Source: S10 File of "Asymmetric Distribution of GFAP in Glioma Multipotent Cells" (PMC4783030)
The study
The authors culture multipotent cells from human glioblastoma and use immunofluorescence and live imaging to examine how GFAP, the main intermediate filament of astrocytes, is distributed when these cells divide.

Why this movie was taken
It is one of two films that follow GFAP and the Golgi apparatus together in living cells. The cells are mGb4, a clonal line from a patient's glioblastoma, grown on poly-D-lysine/laminin and transfected with GFAP fused to EGFP (green; which GFAP construct is not stated) and a DsRed-Monomer-Golgi marker (red, Golgi apparatus). Nuclei are not labelled. Single panel; the grey side bars are not data. Time-lapse confocal, 40x oil objective, with z-planes 0.5-1 µm apart merged into one projection. The printed clock runs from 0 to about 3 h 29 min over 42 frames, about 5 min apart if evenly spaced. Scale bar 10 µm.

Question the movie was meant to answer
When a cell divides, how are GFAP and the Golgi marker distributed between the two daughter cells, and is there any relation between the two?

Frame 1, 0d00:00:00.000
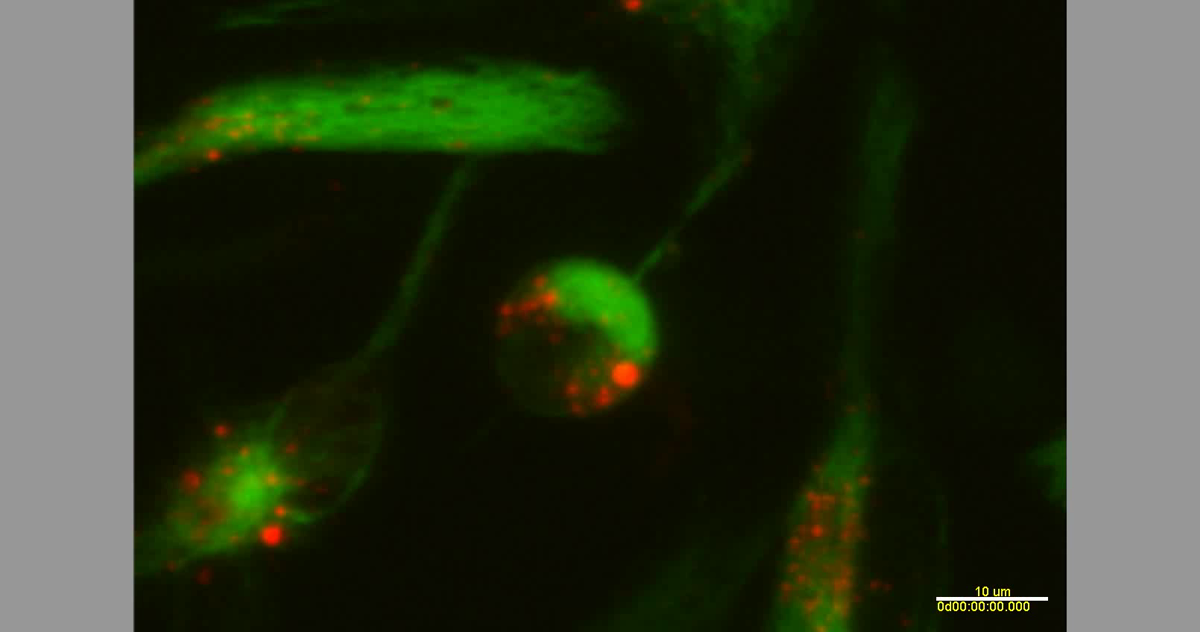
These glioblastoma cells carry an astrocyte-type cytoskeleton: GFAP polymerises into filaments that normally run along the cell body and processes. The interphase neighbours show this, one packed with lengthwise GFAP bundles, another with GFAP massed beside a dark oval that is probably its nucleus. Their Golgi marker sits in scattered puncta rather than a compact ribbon, so puncta alone do not indicate mitosis here.

The central cell has rounded to about 14 µm across, as cells do on entering mitosis, and keeps one thin process reaching toward a neighbour. Its GFAP is already polarised, gathered into a dense crescent against the cortex on the process side, while the opposite half is nearly empty. The GFAP-poor interior probably holds the chromosomes and spindle, but without a DNA label the stage is uncertain. The Golgi marker lies mainly in two groups, one at each end of the crescent; the largest, brightest spot could be a marker aggregate or a lysosome.

In other cells, mitotic kinases break up the Golgi, whose fragments are then shared between daughters, and phosphorylation of GFAP allows its filaments to be severed at the furrow. The test here is whether the cleavage plane splits this crescent or leaves it to one daughter, and whether the Golgi follows.

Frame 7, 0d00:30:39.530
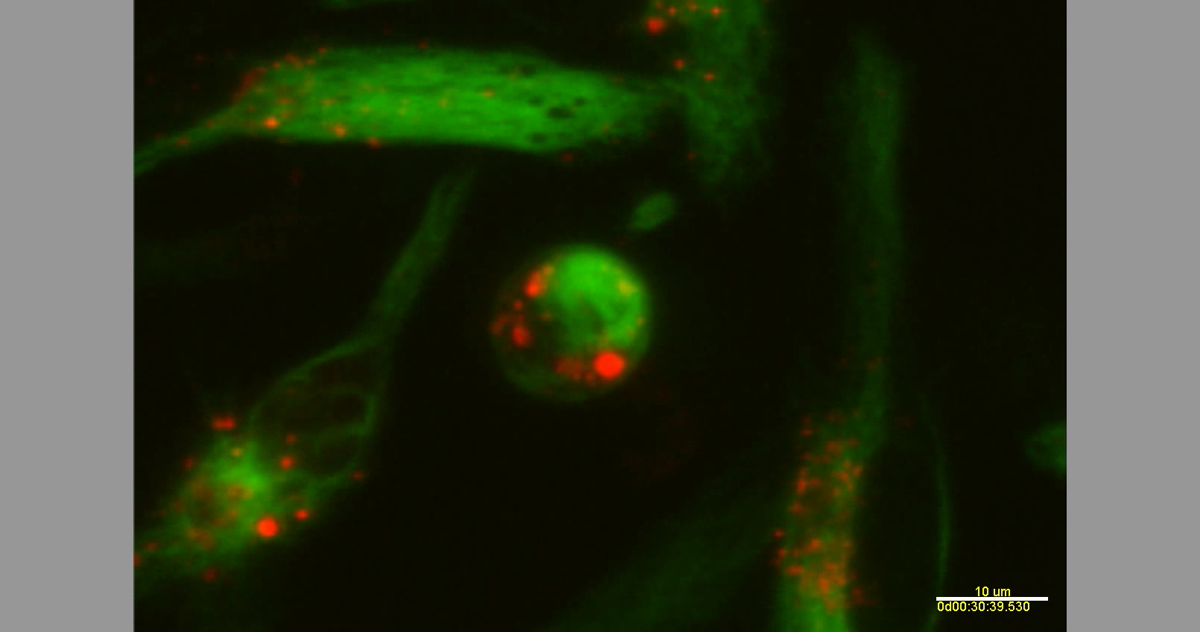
The rounded cell is still before cytokinesis: over 30 minutes it neither elongates nor furrows, which fits prometaphase or metaphase, though without a DNA label a mitotic delay cannot be excluded. Its GFAP stays on the same side but changes from a cortical crescent into a broader mass that reaches inward around a small dim pocket. This suggests the network is being remodelled, probably by mitotic phosphorylation loosening its filaments, although rotation of the cell could also change the projected shape. The asymmetry therefore persists while the network remodels.

The Golgi marker remains in fragments, some gathering into larger clumps along the GFAP-poor cortex, while the brightest spot stays at the GFAP border. A few small puncta lie within the GFAP mass, as they did at the start, so the two markers are not strictly segregated.

The thin process loses its visible link to the neighbour by about 15–20 minutes, then shortens into a GFAP-containing bead just outside the cell. GFAP may have withdrawn from a process that itself persists: dividing mGb4 cells filled with free EGFP in another film of this study keep thin cytoplasmic processes. Whether that GFAP will rejoin the cell is unclear.

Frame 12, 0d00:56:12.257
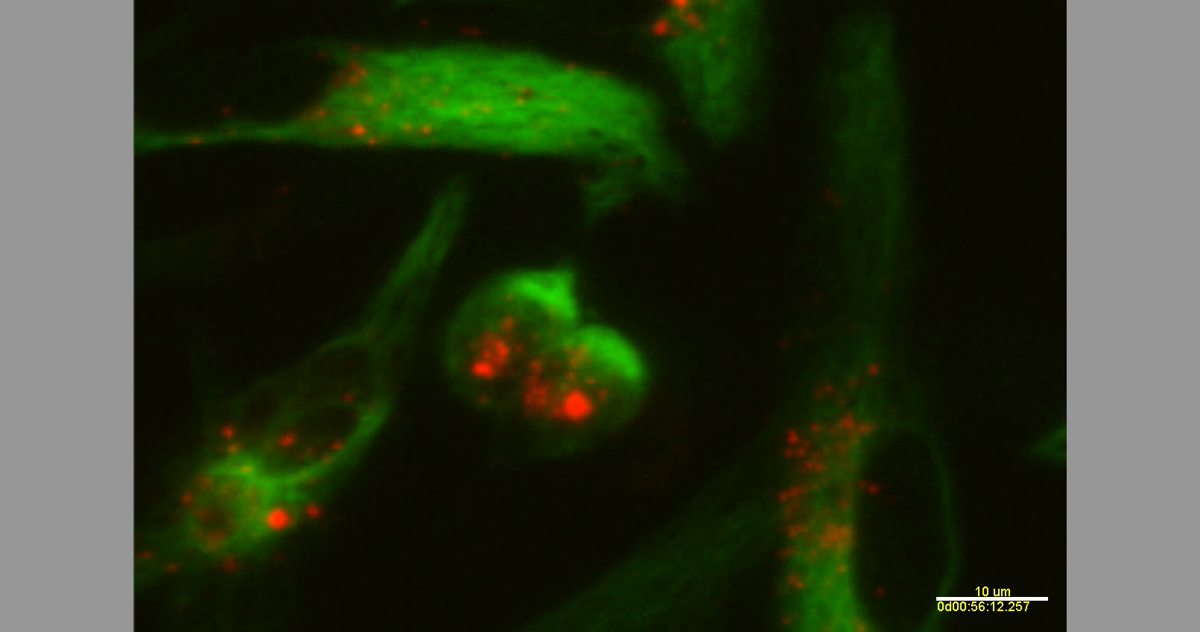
The cell has divided by cutting across its GFAP mass, so both daughters inherit GFAP in nearly even shares. It is still round at about 36 minutes, furrowed by 41 and almost pinched into two spheres by 46, which rules out a lasting mitotic arrest. GFAP first spans the furrow as a continuous band, then separates into two caps; at 46–51 minutes one daughter holds roughly 52–61% of the GFAP signal, about its share of the projected cell area. This fits severing of filaments at the cleavage site, as known from other cells, although mechanical partition could contribute. Each cap stays on the original GFAP-rich side, so the mother's polarity passes to both daughters.

Golgi fragments also enter both, mostly on the GFAP-poor side, while the brightest spot goes whole to the daughter with slightly less GFAP. Without that spot, the other daughter has about 60% of the Golgi signal; with it, the balance tips the other way. By 56 minutes the daughters press together and the fragments gather into tighter groups, probably early Golgi reassembly. The daughter without the brightest spot extends a GFAP-rich point beside the furrow, perhaps the start of respreading. Abscission cannot be judged.

The outlying GFAP bead has become ring-shaped but has not visibly rejoined; a neighbour's protrusion now overlaps its site, so its origin in the mitotic cell is less certain than I suggested.

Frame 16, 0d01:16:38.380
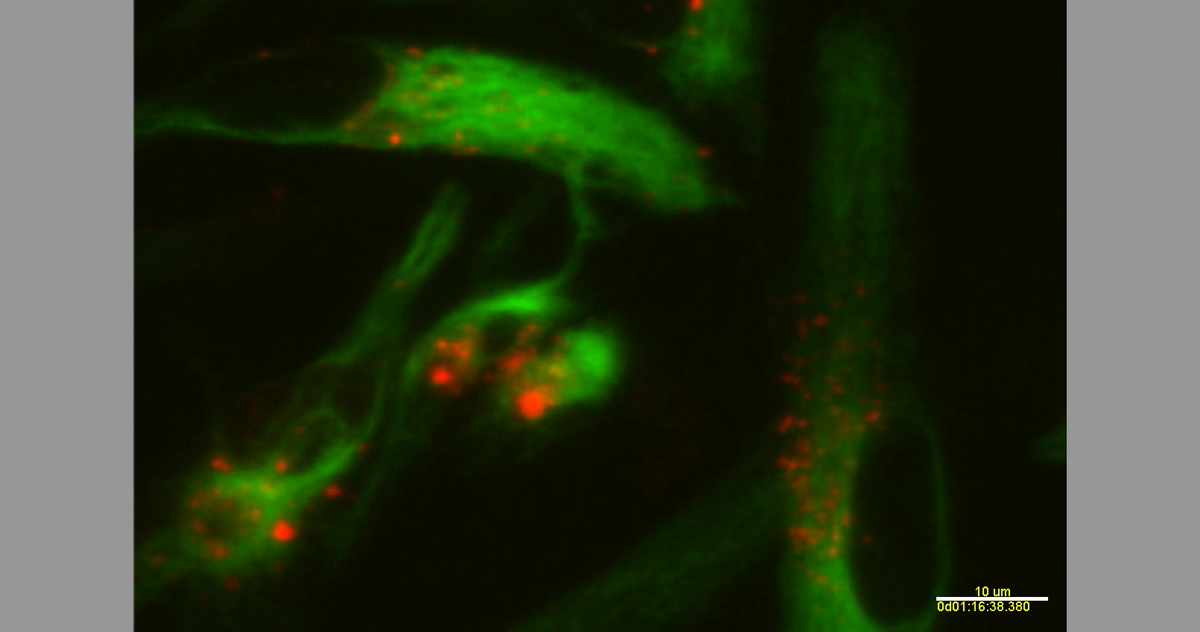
The two daughters now behave differently: the one without the brightest Golgi spot respreads, while its sister stays rounded. The spreading daughter draws its GFAP cap into a long band along its outer edge, and its point continues into a thin strand that by about 61 minutes reaches the ring-shaped GFAP bead, now joined to a neighbour's protrusion, and thickens over the next 15. This supports my guess that the point marked respreading. GFAP is probably refilling a process along a surviving tether to the bead, although this is a different neighbour from the one the mother's process first touched; it may supply part of the strand, and contact need not mean a cytoplasmic link. From about 1 h 12 min the same daughter also sends a GFAP strand from its other end, more than 10 µm long by 1 h 17 min, so it is already becoming bipolar.

The sister keeps its GFAP as a compact, blunt mass, so the caps now differ in organisation; this may simply reflect spreading at different rates.

The Golgi marker remains clustered in both daughters. In the rounded one, puncta increasingly overlap the GFAP border, though the projection may superimpose separate depths. The middle puncta lie near the shared boundary and cannot be assigned confidently. They could include the small midbody-side Golgi that other mammalian cells assemble in each daughter before it joins the main one (PMC4679863).

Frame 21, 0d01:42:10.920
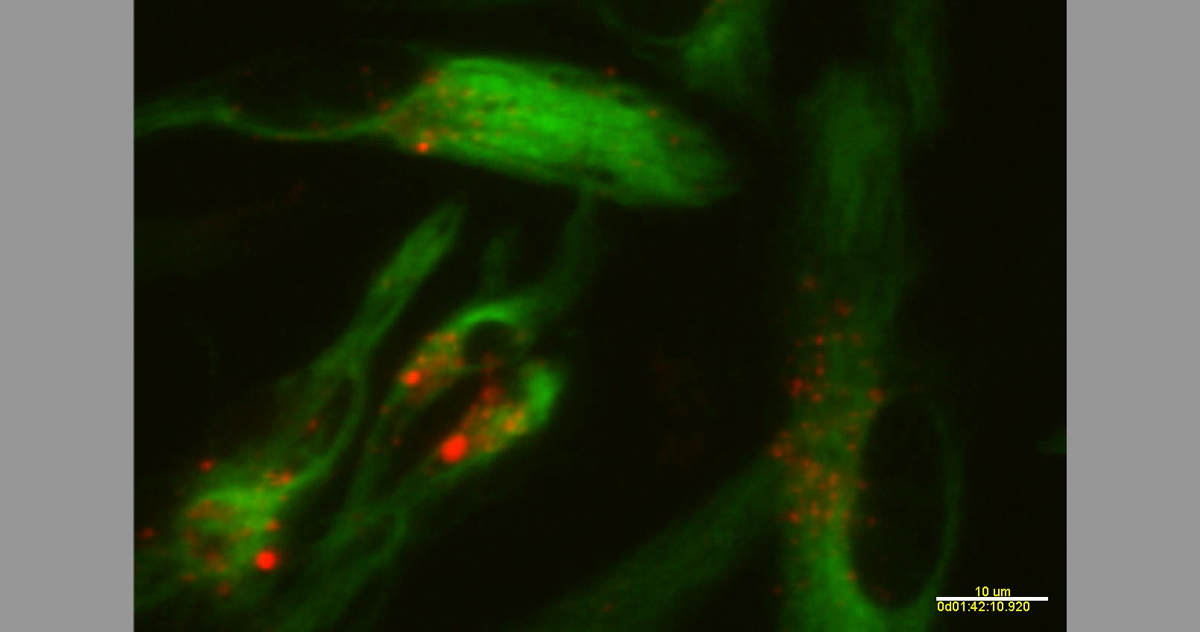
The sister with the brightest Golgi spot is now respreading too, so the earlier difference between the caps mostly reflected a delay. From about 1 h 22 min faint GFAP wisps appear on the side away from its cap; by 1 h 37 min they form long bundles running away from the cap, while the body narrows and the cap shrinks to a small hook. GFAP is probably redistributing from the cap into a new process. The bundles run into the same area as the first daughter's second process, so part of them could belong to that cell or to one beneath.

The first daughter's GFAP band tightens into an arch over a dark pocket only about 4–5 µm wide, with some of the middle puncta within or beside it. It is probably GFAP-free cytoplasm, being much smaller than the roughly 10 µm nuclei of mGb4 cells in this study's DNA-labelled film. The strand to the neighbour becomes broader and dimmer, more like a flattening process than a taut tether.

Golgi fragments stay clustered in both daughters and now intermix more with GFAP. The sister's lie along its length, with the brightest spot, still whole, at the end facing the new bundles. The middle puncta remain unassignable. Thus both daughters keep both markers, but overlap in projection does not show that GFAP positions the Golgi.

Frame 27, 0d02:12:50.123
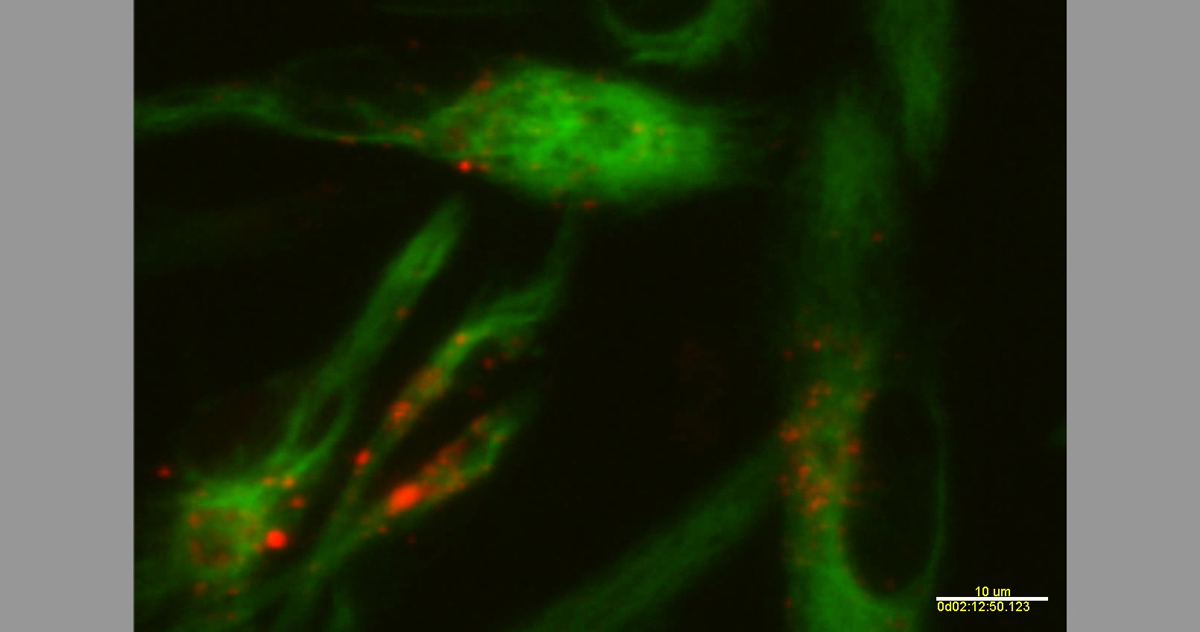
Both daughters are leaving the rounded post-mitotic shape for slender, bipolar forms, and Golgi elements follow the new axis. The sister's GFAP hook fades and draws out into a tapered mesh, while its Golgi cluster stretches lengthwise and the brightest spot moves about 6 µm toward the new bundles. This supports GFAP redistribution from cap to process. In the first daughter, puncta spread along the GFAP band, one lying well down the opposite process by about 2 h 2 min. Microtubule motors probably move these elements as the cell elongates; shared alignment does not show that GFAP carries them.

The first daughter's arch straightens and its pocket opens. Its strand narrows and still reaches the neighbour, so it looks more like a slender process than a flattening one. Some middle puncta stay beside this daughter and probably belong to it.

The neighbour is migrating rather than rounding for mitosis. Its brightest Golgi spot has advanced about 22 µm since the start, near 10 µm per hour, always behind the main GFAP mass, while its GFAP-rich body has shortened from about 39 to 23 µm. In this interval its parallel GFAP bundles become a mesh around a dark gap, so the filaments are rearranged as the body moves.

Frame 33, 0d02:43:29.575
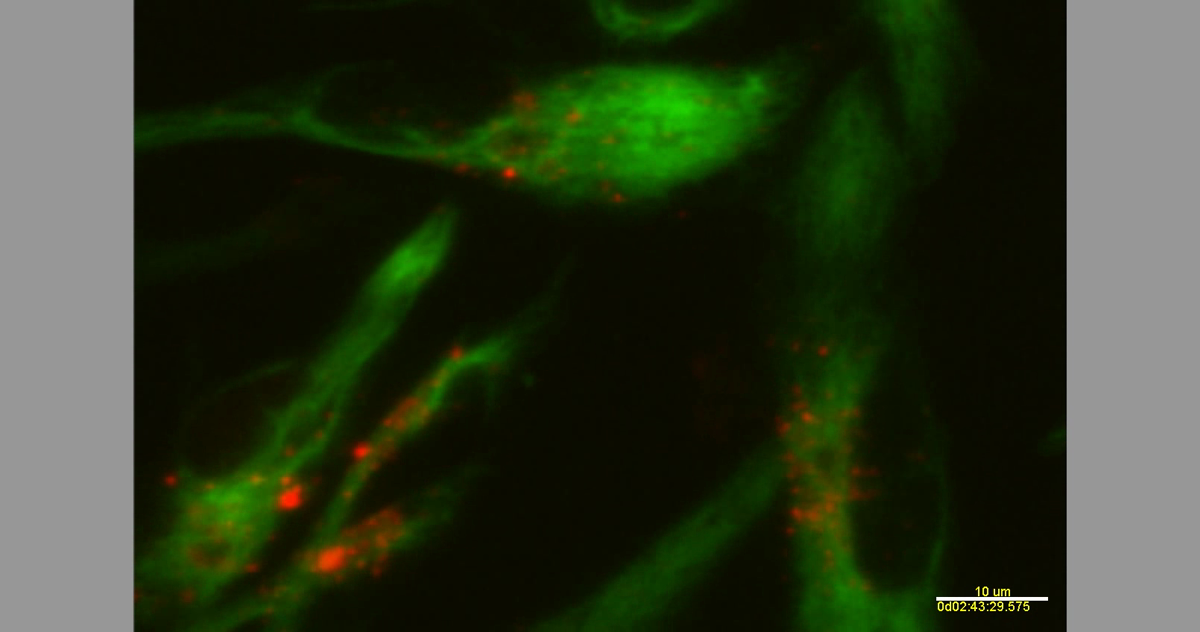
The daughters are moving apart as slender interphase-like cells, and their GFAP and Golgi now diverge in the sister. Its whole Golgi cluster travels toward the new bundles and becomes more compact, the brightest spot advancing almost 9 µm, while the GFAP mesh at the opposite end fades. The perinuclear cytoplasm is probably advancing into the new process; since the neighbour's GFAP stays bright, bleaching alone is unlikely. A cohesive Golgi cluster beside so little GFAP suggests that a dense GFAP network is not needed to hold it together.

The first daughter keeps its puncta along a thinning GFAP band; the largest shifts back and forth but ends within 1 µm of where it began. Its strand fades from the neighbour's end, leaving a gap by about 2 h 38 min, through retraction or loss of GFAP filaments; an unlabelled tether may remain.

The neighbour keeps migrating: its front advances about 5 µm, GFAP concentrates toward that front, a small protrusion appears there, and its rear tapers.

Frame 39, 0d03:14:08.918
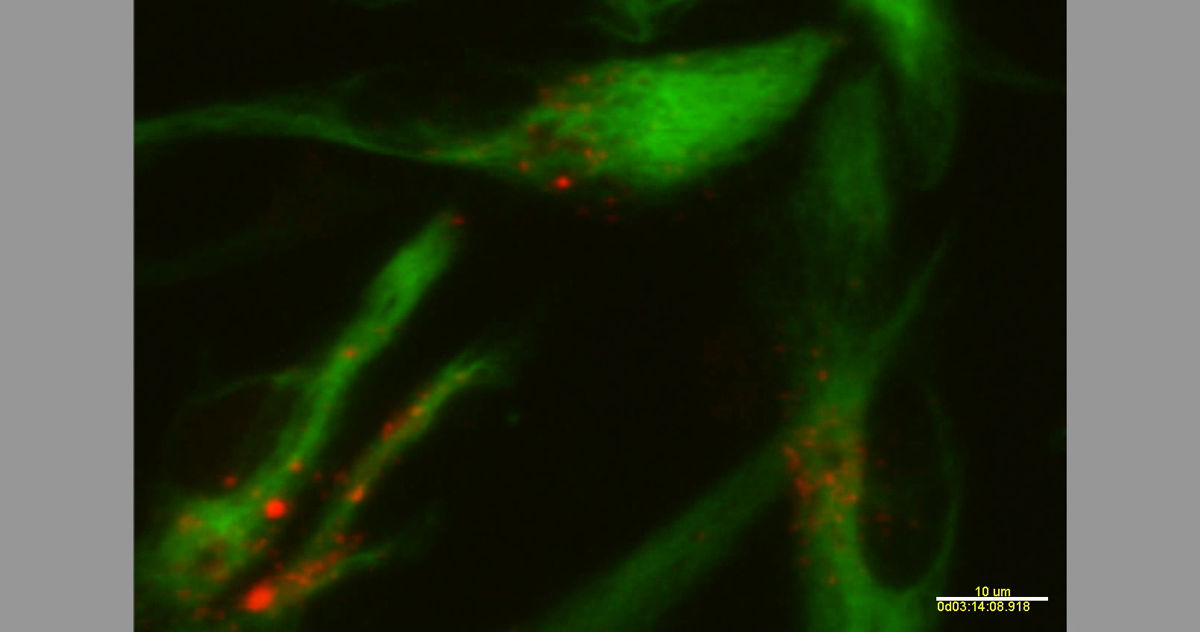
The sister keeps moving into its new process: the brightest Golgi spot advances another 7 µm or so, still whole and at the leading end. The rest of its Golgi cluster now strings out behind it along a thin GFAP strand, so the compactness I noted earlier was temporary, and my inference about Golgi cohesion without dense GFAP is weaker. Cell elongation, with microtubule motors, probably shapes both patterns.

The first daughter retracts its end nearest the neighbour: the faint GFAP strand disappears, and its largest punctum, still moving back and forth, ends about 4 µm the other way. The other puncta remain strung along the GFAP band. Both daughters thus keep both markers, without proof that GFAP carries the Golgi.

The neighbour's migration continues, as its GFAP front extends almost 5 µm into a pointed leading process while Golgi puncta follow behind. Non-dividing cells remodel too: one cell sharpens a curved GFAP bundle around a GFAP-poor oval, probably its nucleus, and shows puncta along its process, and another grows a fine GFAP-containing protrusion. Such changes therefore need not be consequences of division.

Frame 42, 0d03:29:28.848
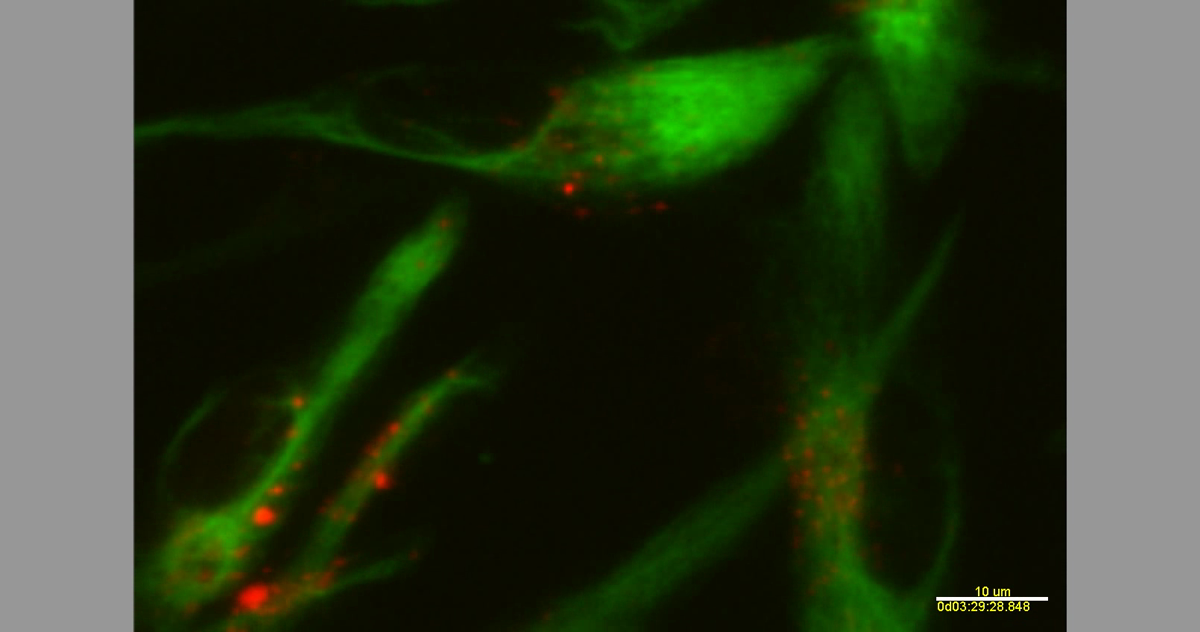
The daughters end as separate slender cells, each with GFAP and Golgi marker, but without a fixed spatial relation between the two. The sister's brightest Golgi spot stalls, shifting less than 1 µm net in 15 minutes after its earlier run, while most of its fragments draw up near it and one lags along the thin GFAP strand, so its Golgi is probably catching up; the strand itself hardly shortens, and the cell's leading part lies outside the view. In the first daughter, puncta reshuffle along a GFAP band that barely moves; the brightest now lies midway, though at this sampling I cannot tell whether it is the one that slipped earlier.

A non-dividing cell gives the clearest separation: one punctum travels about 7 µm toward the cell body in the last 10 minutes while the GFAP process stays in place. Motors on microtubules probably drive this.

The neighbour's front no longer advances where it meets another cell, but its rear still draws forward by a few micrometres and its GFAP packs more densely. Its leading edge has therefore stalled, perhaps through contact, rather than the whole cell having stopped; GFAP filaments still frame a dark oval behind the dense mass, probably the nucleus.

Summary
These glioblastoma cells rebuild GFAP and Golgi organisation through division, then remodel both as they elongate. At 0 min a rounded cell, probably mitotic, holds GFAP in a crescent on one side, with Golgi-marker fragments mainly at its two ends. The GFAP broadens inward by about 31 min, consistent with mitotic loosening of filaments. The cell furrows at about 41 min and is nearly pinched in two by 46 min. The furrow cuts across the GFAP, leaving a cap in each daughter on the original GFAP-rich side, while Golgi fragments enter both and cluster by 56 min.

One daughter respreads and becomes bipolar by about 1 h 17 min; its sister follows after about 1 h 22 min. Their caps become bands, meshes and strands as GFAP probably redistributes into processes. From about 2 h 13 min both are slender, and Golgi elements, probably moved by microtubule motors, shift partly independently of GFAP. By 3 h 29 min the daughters are separate, each retaining both markers.

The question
For this cell the movie largely answers how the markers are shared. GFAP is polarised within the mother, but the furrow splits it nearly evenly: at 46–51 min one daughter holds roughly 52–61% of the GFAP signal, about its share of the projected cell area. That daughter also has about 60% of the Golgi puncta signal, but the brightest spot goes whole to its sister, which then has at least 55% of all Golgi signal. Some puncta between the daughters could not be assigned, the brightest spot is saturated, and the sister's later GFAP dimming is not evidence of unequal inheritance.

Golgi fragments lie mostly on the GFAP-poor side around division (0–56 min), intermix with GFAP by 1 h 42 min, and partly diverge by 2 h 43 min. I therefore see no fixed relation, though projection limits this. The companion film of the pair (S11) differs: there one daughter takes about four fifths of the GFAP and the other about two thirds of the Golgi signal. Two divisions cannot establish frequency.

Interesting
1. The brightest Golgi-marker spot passes whole to one daughter, which respreads later. It could be a lysosome or marker aggregate inherited asymmetrically; protein aggresomes are known to pass to only one daughter in other human cells (PMC1750924). I am confident of its inheritance, but not of its identity or any link to the delay. Test with endogenous GM130, LAMP1 and aggresome staining, then compare spreading across many divisions.

2. GFAP stays on the same side from the mother's crescent to both daughters' caps, and one daughter's first process arises from its cap, reaching the GFAP bead left outside the mitotic cell. Cortical polarity or a surviving tether might guide respreading. The persistence is fairly clear; the guidance is speculative, because that daughter's second process and the sister's new bundles form away from the caps. Test by photoconverting crescent GFAP, labelling membrane and DNA, and depleting GFAP.

3. The migrating neighbour keeps its main GFAP mass ahead of most Golgi puncta throughout, and ahead of a probable nucleus later, while its brightest Golgi spot advances more than 30 µm. GFAP might stiffen or stabilise the leading side. The arrangement is moderately clear, the function unknown. Test with nuclear and microtubule labels, tracking migration after GFAP knockdown and checking endogenous GFAP against overexpression artefacts.

